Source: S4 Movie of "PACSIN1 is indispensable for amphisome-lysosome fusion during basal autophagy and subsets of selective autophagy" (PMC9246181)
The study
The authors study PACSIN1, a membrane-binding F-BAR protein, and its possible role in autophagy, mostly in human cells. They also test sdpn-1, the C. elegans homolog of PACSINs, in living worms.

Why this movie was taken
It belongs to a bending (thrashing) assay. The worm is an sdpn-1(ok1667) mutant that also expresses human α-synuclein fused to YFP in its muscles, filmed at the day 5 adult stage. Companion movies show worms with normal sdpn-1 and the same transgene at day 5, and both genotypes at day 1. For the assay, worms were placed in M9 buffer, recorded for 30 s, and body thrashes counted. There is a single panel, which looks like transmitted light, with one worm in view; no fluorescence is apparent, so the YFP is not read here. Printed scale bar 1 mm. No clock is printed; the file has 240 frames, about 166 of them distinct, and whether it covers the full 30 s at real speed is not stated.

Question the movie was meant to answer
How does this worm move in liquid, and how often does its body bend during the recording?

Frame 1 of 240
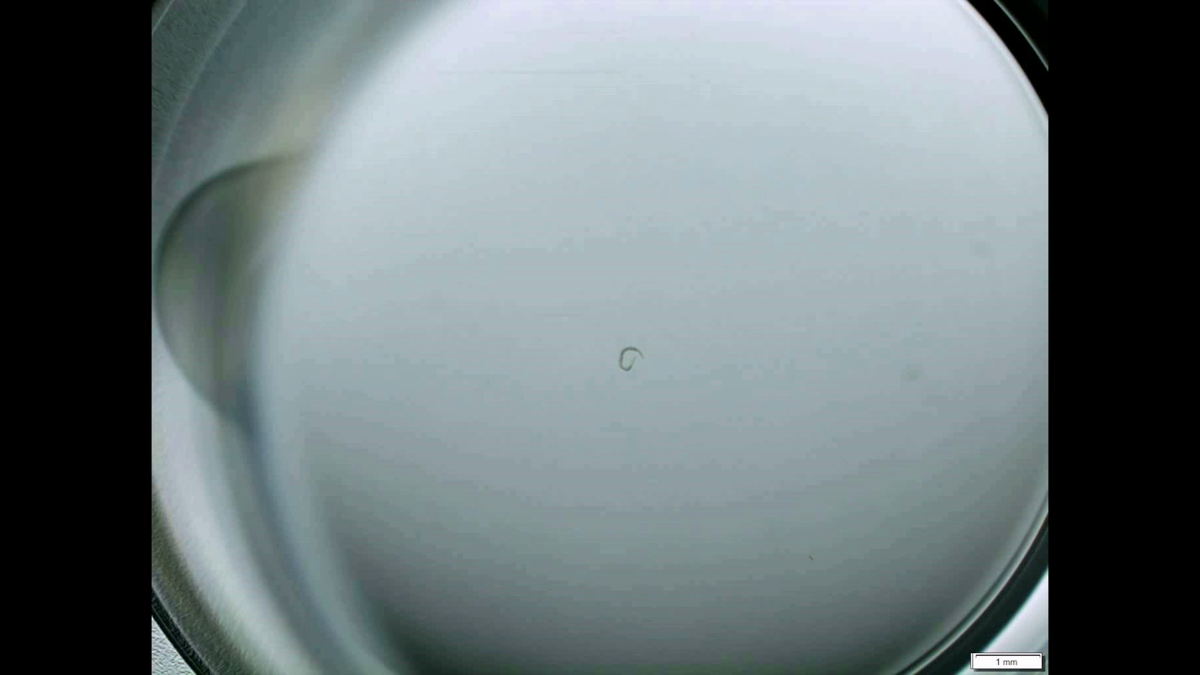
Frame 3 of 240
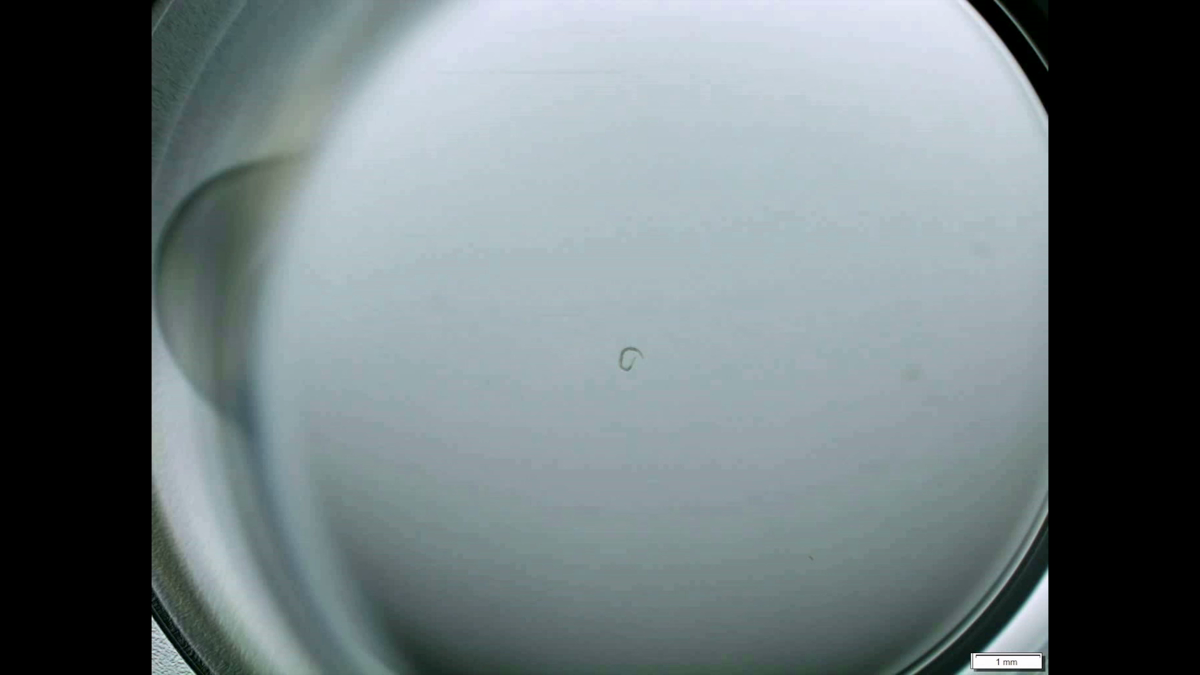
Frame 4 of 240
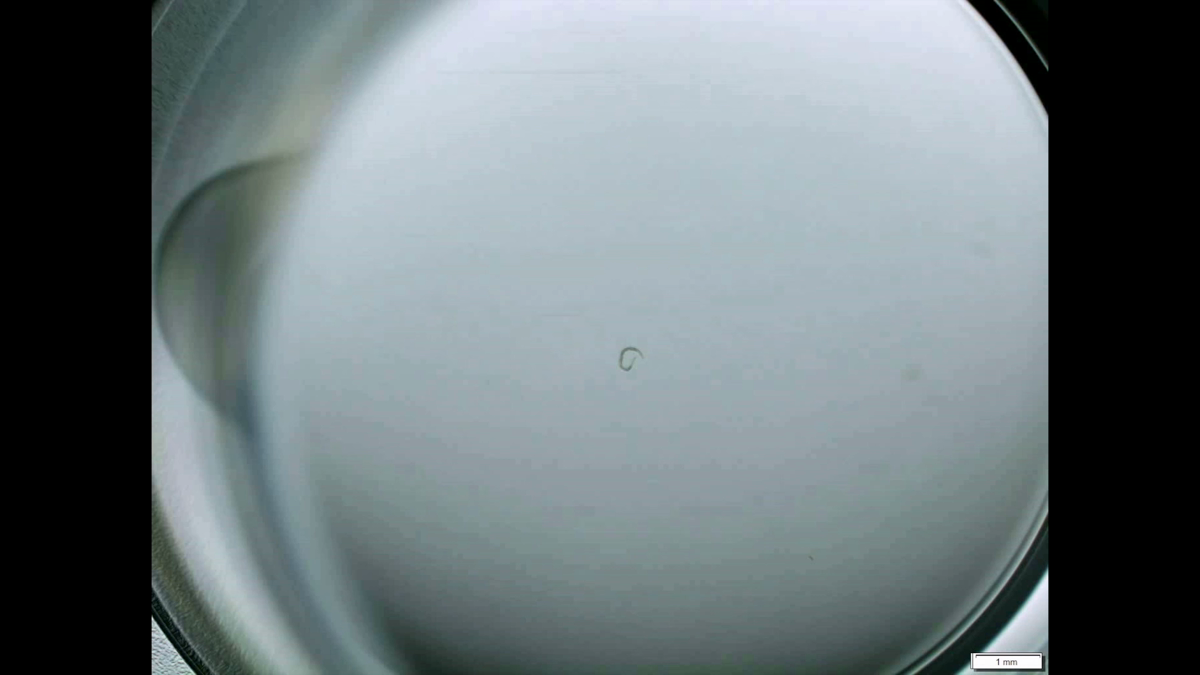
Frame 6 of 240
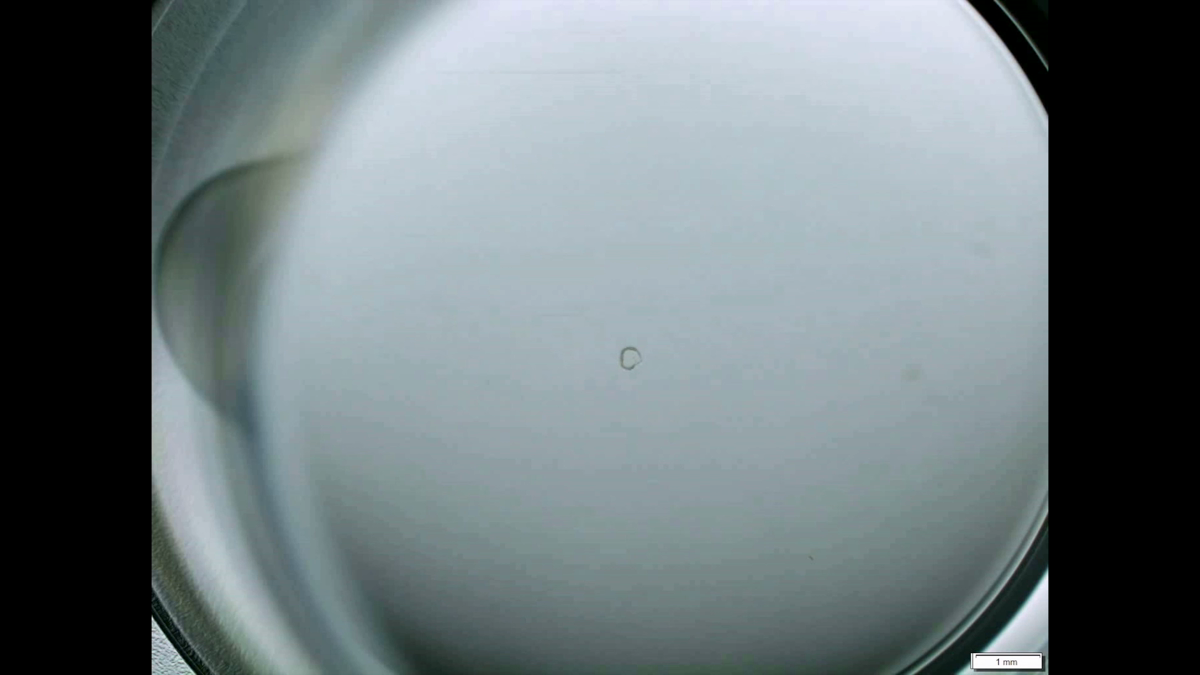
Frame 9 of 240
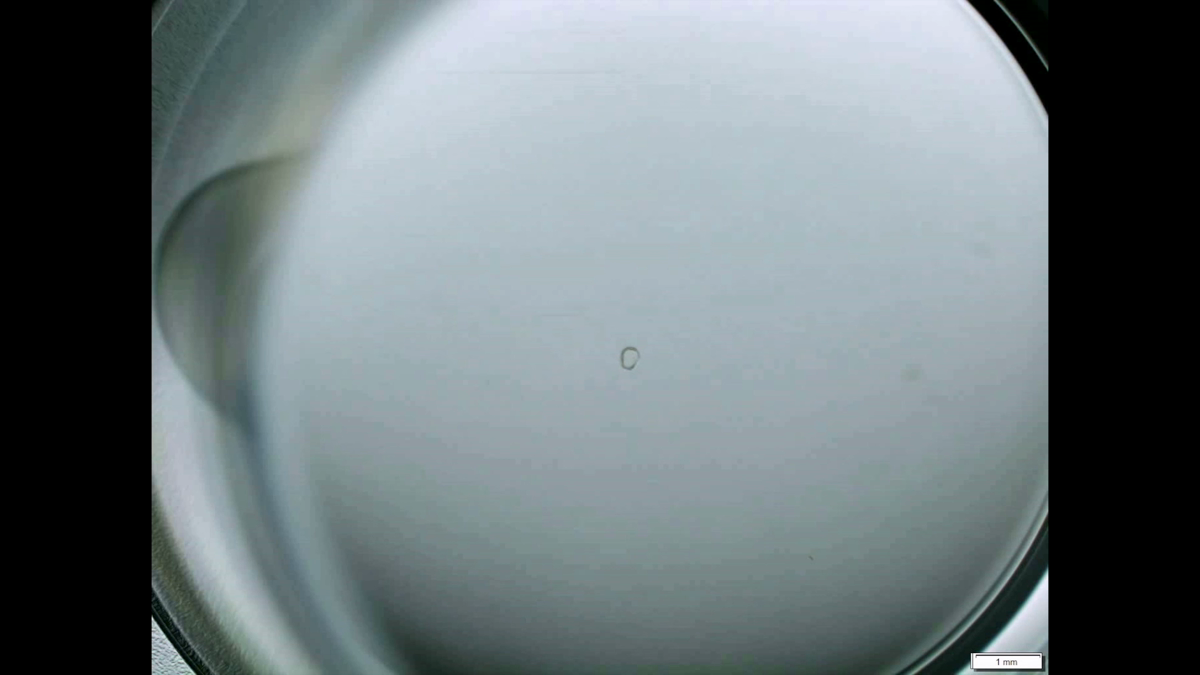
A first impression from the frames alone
All three long coils close to the same body side. Traced from the probable head, the body curves the same way in frames 1-23, 53-90 and 216-240, so the long holds never fall on the other side. Using the crossing times in the notes, ordinary swimming bends last about the same on both sides on average (roughly 10 and 9 frames). The bias therefore sits in the coils, not in every stroke. Muscle weakened evenly by alpha-synuclein would not obviously choose a side. One dorsal or ventral circuit that switches off late, or weak GABAergic inhibition of one side, could (inference). C. elegans in liquid lies on its left or right side, so a consistent side means dorsal or ventral unless the worm rolled over.

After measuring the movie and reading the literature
A worm's three long coils share one side
One swimming mutant worm curled into a ring three times, each time toward the same side of its body, but the deepest bends of the three comparison worms also fell on one side, two of those worms having the normal gene, so the shared side gives no sign of being caused by the mutation and may be the known one-sided deep turn of C. elegans.

Traced from its head, the worm in S4 closes into a ring three times (frames 1-23, 54-88, 216-240), clockwise on screen in 3 of 3, turning 311, 336 and 279 degrees; its deepest bend the other way is 215. Between coils it swims evenly, 186 against 177 degrees. Tracking from one seed gives the same side in 237 of 237 traced frames. So the observation stands for this worm. It is small: two of the three coils are cut by the ends of the film, three of three has a chance of one in four, and the rule holds only for the deepest bends. At 200 degrees the count is 5 against 3.

The proposed cause is a dorsal or ventral circuit fault, or weak inhibition on one side. What it needs most, the identity of the side and the activity of the neurons, cannot be tested in these films. The test that can be run goes against an sdpn-1 cause: bends of at least 220 degrees fall on one side in 3 of 3 companion worms (2 of 2, 1 of 1, and 4 of 4 bends), two with normal sdpn-1. S2's single bend says nothing about consistency, and S3's bends are open C shapes.

The nearest opened work describes this pattern in crawling worms: deep omega and delta turns go through the ventral side over a symmetric background of shallow bends (PMC5030097). Touch-evoked omega turns were exclusively ventral (PMC3614513). In S2 the coil turns the worm about, as an omega turn would. I infer, without having shown it, that the coils here are related turns. A fixed bias of the individual body is a serious rival, since in S3 ordinary strokes are also deeper on the coil side (161 against 112 degrees). It fits less well in the main worm, S1 and S2, where strokes show no clear bias.

What sets this film apart is the hold. The longest span above 230 degrees is 25 frames, against 5, 5 and 5 in the others. Curling into an O in liquid, and its rise with age, is known (PMC4102393). The source paper counts only thrashes, with day-5 mutants at about half the normal number. A turn that ends late would lower that count, but one worm cannot show it, and no worm without alpha-synuclein was filmed here. Marking the vulva and scoring side and duration of each coil in many worms would settle it.

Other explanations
1. Fixed bias of the individual body or muscle, about 20%. For: S3 strokes are deeper on one side throughout (median 161 v 112 deg, p = 6e-5); CeleST reports individual asymmetry, rising with age. Against: strokes are balanced in main (186 v 177), S1 (107.5 v 105, p = 0.83) and S2 (80 v 97, p = 0.64).
2. Chance, about 14%. For: p = 0.25 in main. Against: main, S1 and the four measured S3 bends all one-sided within worm, about 1/64. That figure is weak: the 220 deg cut was chosen after seeing the data, and rival 1 would give the same result.
3. Circuit defect due to sdpn-1, for example weak GABA inhibition of one side (first reader), about 5%. Against: one-sided deepest bends in 2 of 2 normal-sdpn-1 worms; strokes in main are balanced. A defect active only in coils is not excluded. All four worms carry alpha-synuclein, so an effect of the transgene is untested.
4. Artefact (head swap, roll, repeated frames), about 1%. Against: one-seed tracking gives the same side in all traced frames of all four movies. Repeats alter durations, not side.

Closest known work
PMC5030097 (opened), nearest: in crawling C. elegans the deepest bends (omega and delta turns) form extra ventral peaks over a symmetric background of shallow bends. Same: balanced strokes with one-sided coils. Differs: on agar, side identified, no sdpn-1 or alpha-synuclein.
PMC3614513 (opened): touch-evoked omega turns exclusively ventral (n >= 250), helped by tyramine acting on VD neurons. Differs: evoked, on agar.
PMC4102393, CeleST (opened): swimming worms can stop and curl into an O or 6; curling and asymmetry rise with age. Differs: curling is a percentage of time; the passages read do not give the side of each curl.
PMC2834598 and PMC7478975 (listing only): episodic swimming and quiescence. PMC3411251 (listing only): swimming-induced paralysis.
Left as new: same-side coils in liquid, 3 of 3 in one worm, and the long hold in that worm.

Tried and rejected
- Head seeds in S2 after frame 173 were wrong; the tracker flagged 174, raw frames show the worm turned round, and signs were flipped. One-seed tracking then agrees in 240 of 240 frames. A check values for S2 predate this fix and are not used.
- The first wave-direction test was weak (121 of 194 in main, 95 of 185 in S2) and was replaced. In S2 frames 174-240 the lag test stayed uninformative, though 41 of 49 steps favour head to tail.
- In S1 and S2 stroke depth shows no significant side bias (p = 0.83, 0.64), so a general stroke bias is seen only in S3.
- Lower depth cuts: the main worm is not one-sided at 200 deg (5 v 3); S1 is 1 v 3 and S2 is 1 v 4 at 140 deg.
- Ring-hole area flagged only 3 frames; dropped.
- Bends per second were not computed; frame rate is unstated.

